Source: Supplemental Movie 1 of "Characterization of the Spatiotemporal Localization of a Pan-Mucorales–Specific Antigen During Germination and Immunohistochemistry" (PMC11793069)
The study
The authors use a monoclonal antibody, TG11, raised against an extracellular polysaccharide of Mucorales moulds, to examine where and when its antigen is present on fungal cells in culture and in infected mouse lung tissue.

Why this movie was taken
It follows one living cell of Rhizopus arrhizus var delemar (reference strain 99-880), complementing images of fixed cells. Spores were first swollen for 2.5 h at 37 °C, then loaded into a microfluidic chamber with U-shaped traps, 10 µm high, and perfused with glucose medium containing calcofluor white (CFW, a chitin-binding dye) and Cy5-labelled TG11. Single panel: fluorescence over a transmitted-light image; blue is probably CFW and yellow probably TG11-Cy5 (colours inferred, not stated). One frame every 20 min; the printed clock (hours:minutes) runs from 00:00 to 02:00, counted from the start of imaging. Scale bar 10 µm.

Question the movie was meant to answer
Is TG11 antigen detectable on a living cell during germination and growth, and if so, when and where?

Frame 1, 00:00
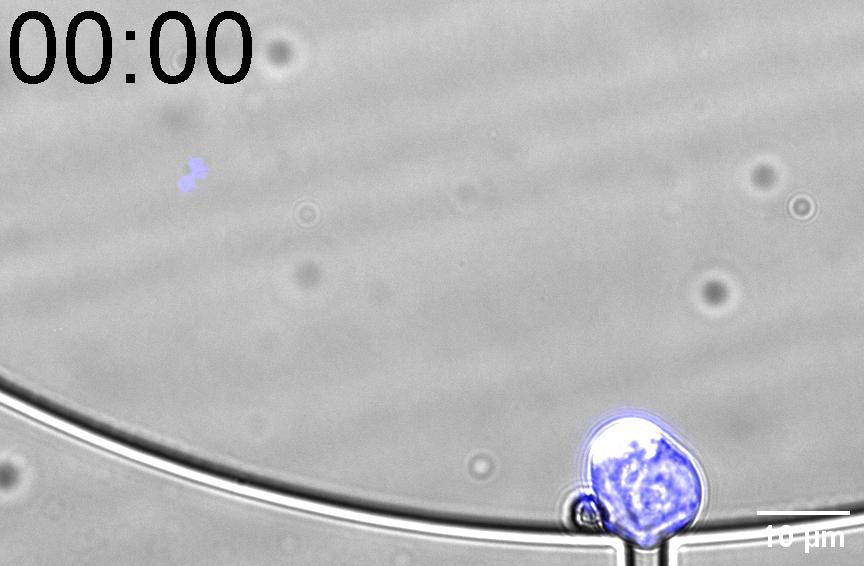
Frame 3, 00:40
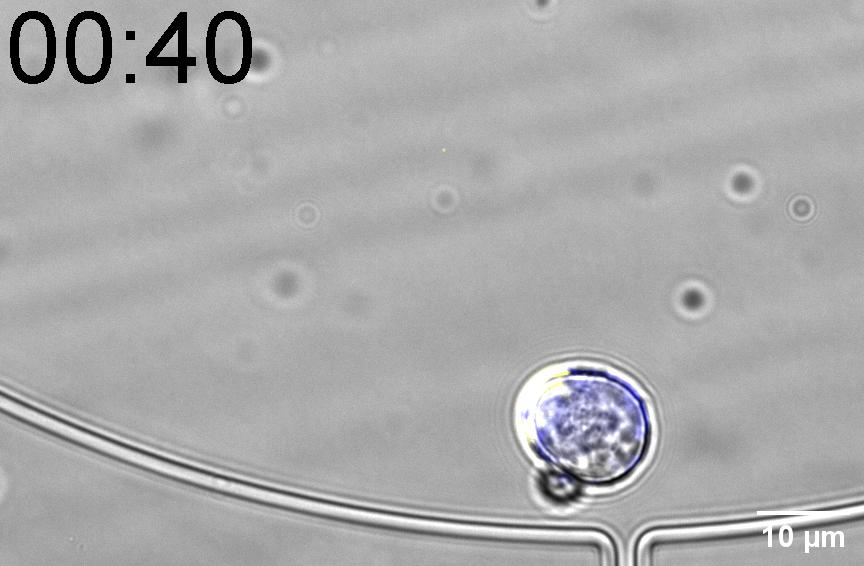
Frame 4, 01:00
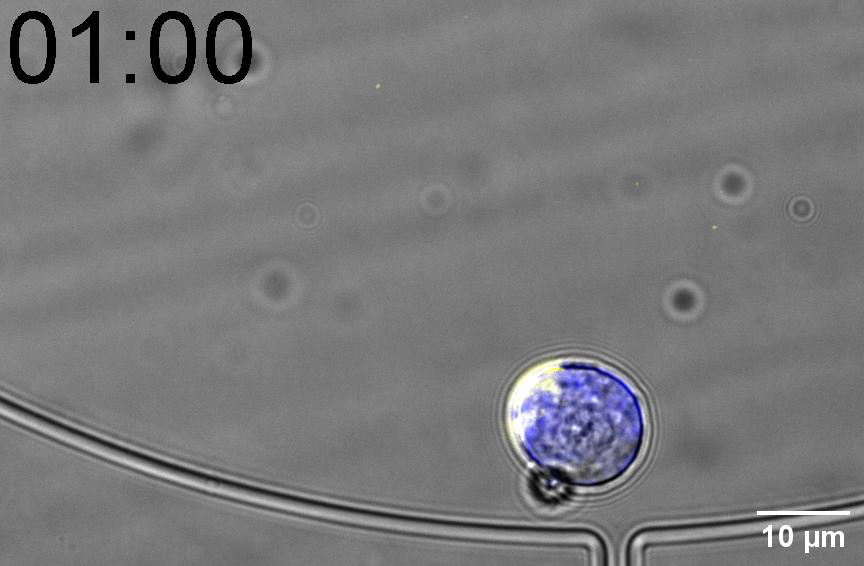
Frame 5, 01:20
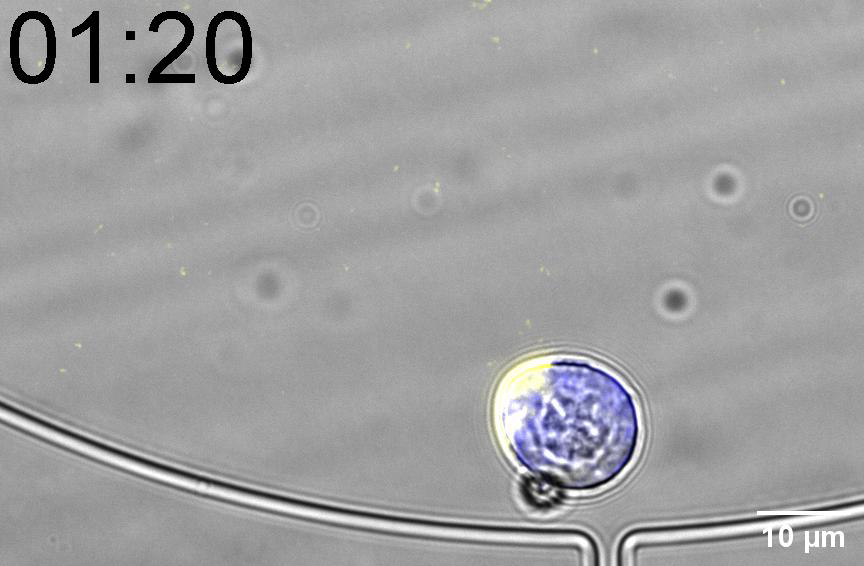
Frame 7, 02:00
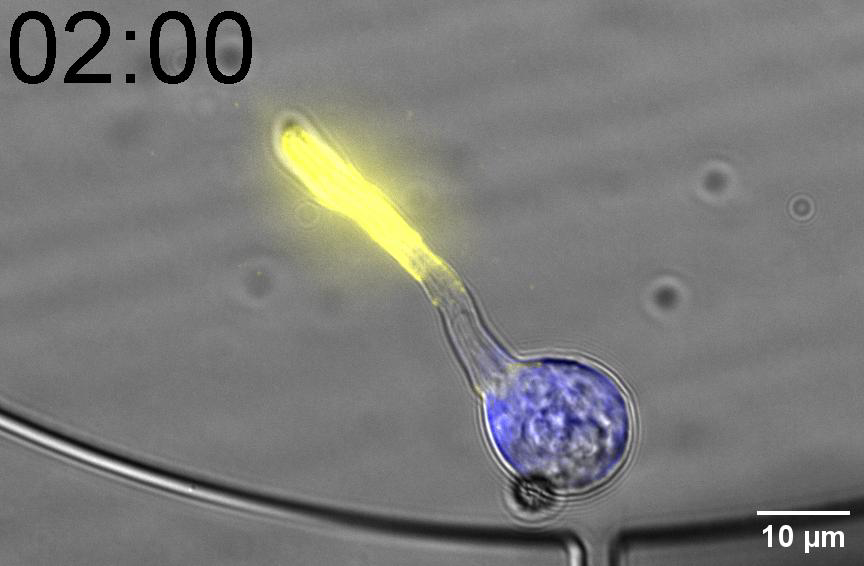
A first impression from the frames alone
TG11 exposure has two phases separated by a bare germ tube, leaving a sharp border on the hypha. Frames: TG11 marks the spore flank up to 01:20. By the notes, the roughly 13 µm tube at 01:40 was bare although antibody still labelled the flank. At 02:00 roughly the distal 20 µm is intensely labelled, while the stretch that existed at 01:40 is still almost bare. The border is ragged, with label spilling further along the two edges and in patches. Established: tip growth lays down new wall at the apex and leaves older wall behind, so position along the tube approximates wall age. Inference: the cell changed what it exports or exposes soon after 01:40. The border may therefore record a change from first germ-tube wall to hyphal wall. Slow antibody binding predicts the opposite pattern, with older wall labelled more. The 20 min interval limits the timing, and only one cell is shown.

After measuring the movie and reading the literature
Antibody brightly marks only the newer germ tube
In the one living Rhizopus cell filmed, the first 13 micrometres of germ tube showed no antibody along its outer half while the spore patch was marked, and 20 minutes later the newly added wall was brightly coated while the tube base stayed much dimmer.

Two results count against the finding. The last frame loses most label as weak as the spore patch: only 6% of 1671 clearly yellow neck and flank pixels stay above a low cutoff, though the authors' Cy5-only strip still shows the patch. And among six readable fixed tubes of the same strain at 5-7 h, none clearly has a 9-13 µm unlabelled base, with one ambiguous by eye. So 'bare' must be read as 'much dimmer', and nothing beyond this one cell is claimed.

Hyphae grow at the tip, so distance along a young tube roughly records when each piece of wall was made (established). In this cell (1 of 1), the tube at 01:40 was about 13 µm long. Its outer half had no label above haze, while the flank, neck and floating specks were clearly yellow. Twenty minutes later the tube was about 36 µm long. Aligned on the spore, bright label covers the wall added since and the last 3-4 µm of older tube, and the base is far dimmer. The 01:40 frame, displayed more sensitively, is the better evidence that the first tube lacked label.

The border is not sharp. It moves from 9 to 17 µm with the threshold chosen, and the distal signal is clipped. It brackets the old tip rather than matching it. The spore patch does not end before the tube is labelled, so two separate phases are not shown.

Antibody was already on the spore patch, so late or slow binding alone does not explain a darker older wall. More accessible antigen on newer wall is the best reading of this cell (inference, about 75%). Its cause is untested. A developmental switch is one option (about 20%). Fixed cells argue against it as a rule, but they had fixation, detergent and five times more antibody, so antigen masked from live antibody could reconcile the two. Medium change, CFW or repeated illumination could also have altered the growing tip.

The source paper draws the unlabelled base in its schematic, while its text says label begins at the emerging tip and then covers the whole length. Zoned surface antigens on germ tubes are known in Candida and, between spore head and tube, in Mucorales. What is left as new is one measured border in one cell. Several germlings at fixed exposure, imaged often, with a no-light control and a late-antibody group, would decide it.

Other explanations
(a) Experiment-specific onset, about 35%: YPD to YPG to perfused YNB/glucose, CFW, antibody, repeated excitation (Methods). For: the border brackets the tip at an imaging time, and fixed cells lack a long unlabelled base. Against: the border spans 9-17 µm depending on threshold, so the coincidence is weak; no control exists.

(b) Antigen in the first tube masked from live antibody, or shed, about 20%. For: fixed cells had formaldehyde, 0.1% Tween and 5 rather than 1 µg/ml antibody and are labelled near the base. Against: the spore patch stained live.

(c) Display, focus, bleaching or other, about 20%. For: the 02:00 display loses most flank label, and the distal signal clips. Against: no tube label at 01:40, where haze, puncta and flank show; both tube segments are in comparable transmitted focus; bleaching cannot remove label not seen at 01:40.

(d) Late or slow antibody alone, under 5%: the flank was already labelled, and older accessible wall should be labelled at least as much.

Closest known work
Nearest opened: PMC11793069 (source): same cell and pattern, drawn but not interpreted. New here is only the measurement that the label bracket coincides with the earlier tip, plus its limits.

PMC9273023 (opened, passages): Candida albicans Als1 lies closest to the mother cell and fades as the germ tube elongates; Als3 and Hwp1 differ. Same: zones along a germ tube. Differs: proteins, a yeast, fixed cells.

PMC12239770 (opened, passages): R. arrhizus, M. circinelloides and L. corymbifera show mannan on the tube, and beta-1,3-glucan on the spore head or spore-tube junction. Same: surface zoning of Mucorales germlings. Differs: fixed cells, other antigens, no border within the tube.

PMC10739493 (opened, passages): TG11 antigen secreted after germination, associated with active hyphal growth; no zoning in the passages read.

PMC9325280: queried, no matching passage. PMC9882835 and PMC7718758: abstract only.

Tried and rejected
Misalignment: aligned on the spore; the earlier tube overlays the proximal later tube. Sensitivity at 01:40: passes, flank and 48 puncta found. Sensitivity at 02:00: fails at flank level. Precise border-tip match: fails, position moves 9-17 µm with threshold. Puncta as gain calibrators: none of eight recur at the same place. Tube width: edge detector erratic, no claim. Repeat in fixed cells: not supported. Searches for late antigen onset along a Mucorales germ tube found nothing beyond the source (openly licensed papers only).

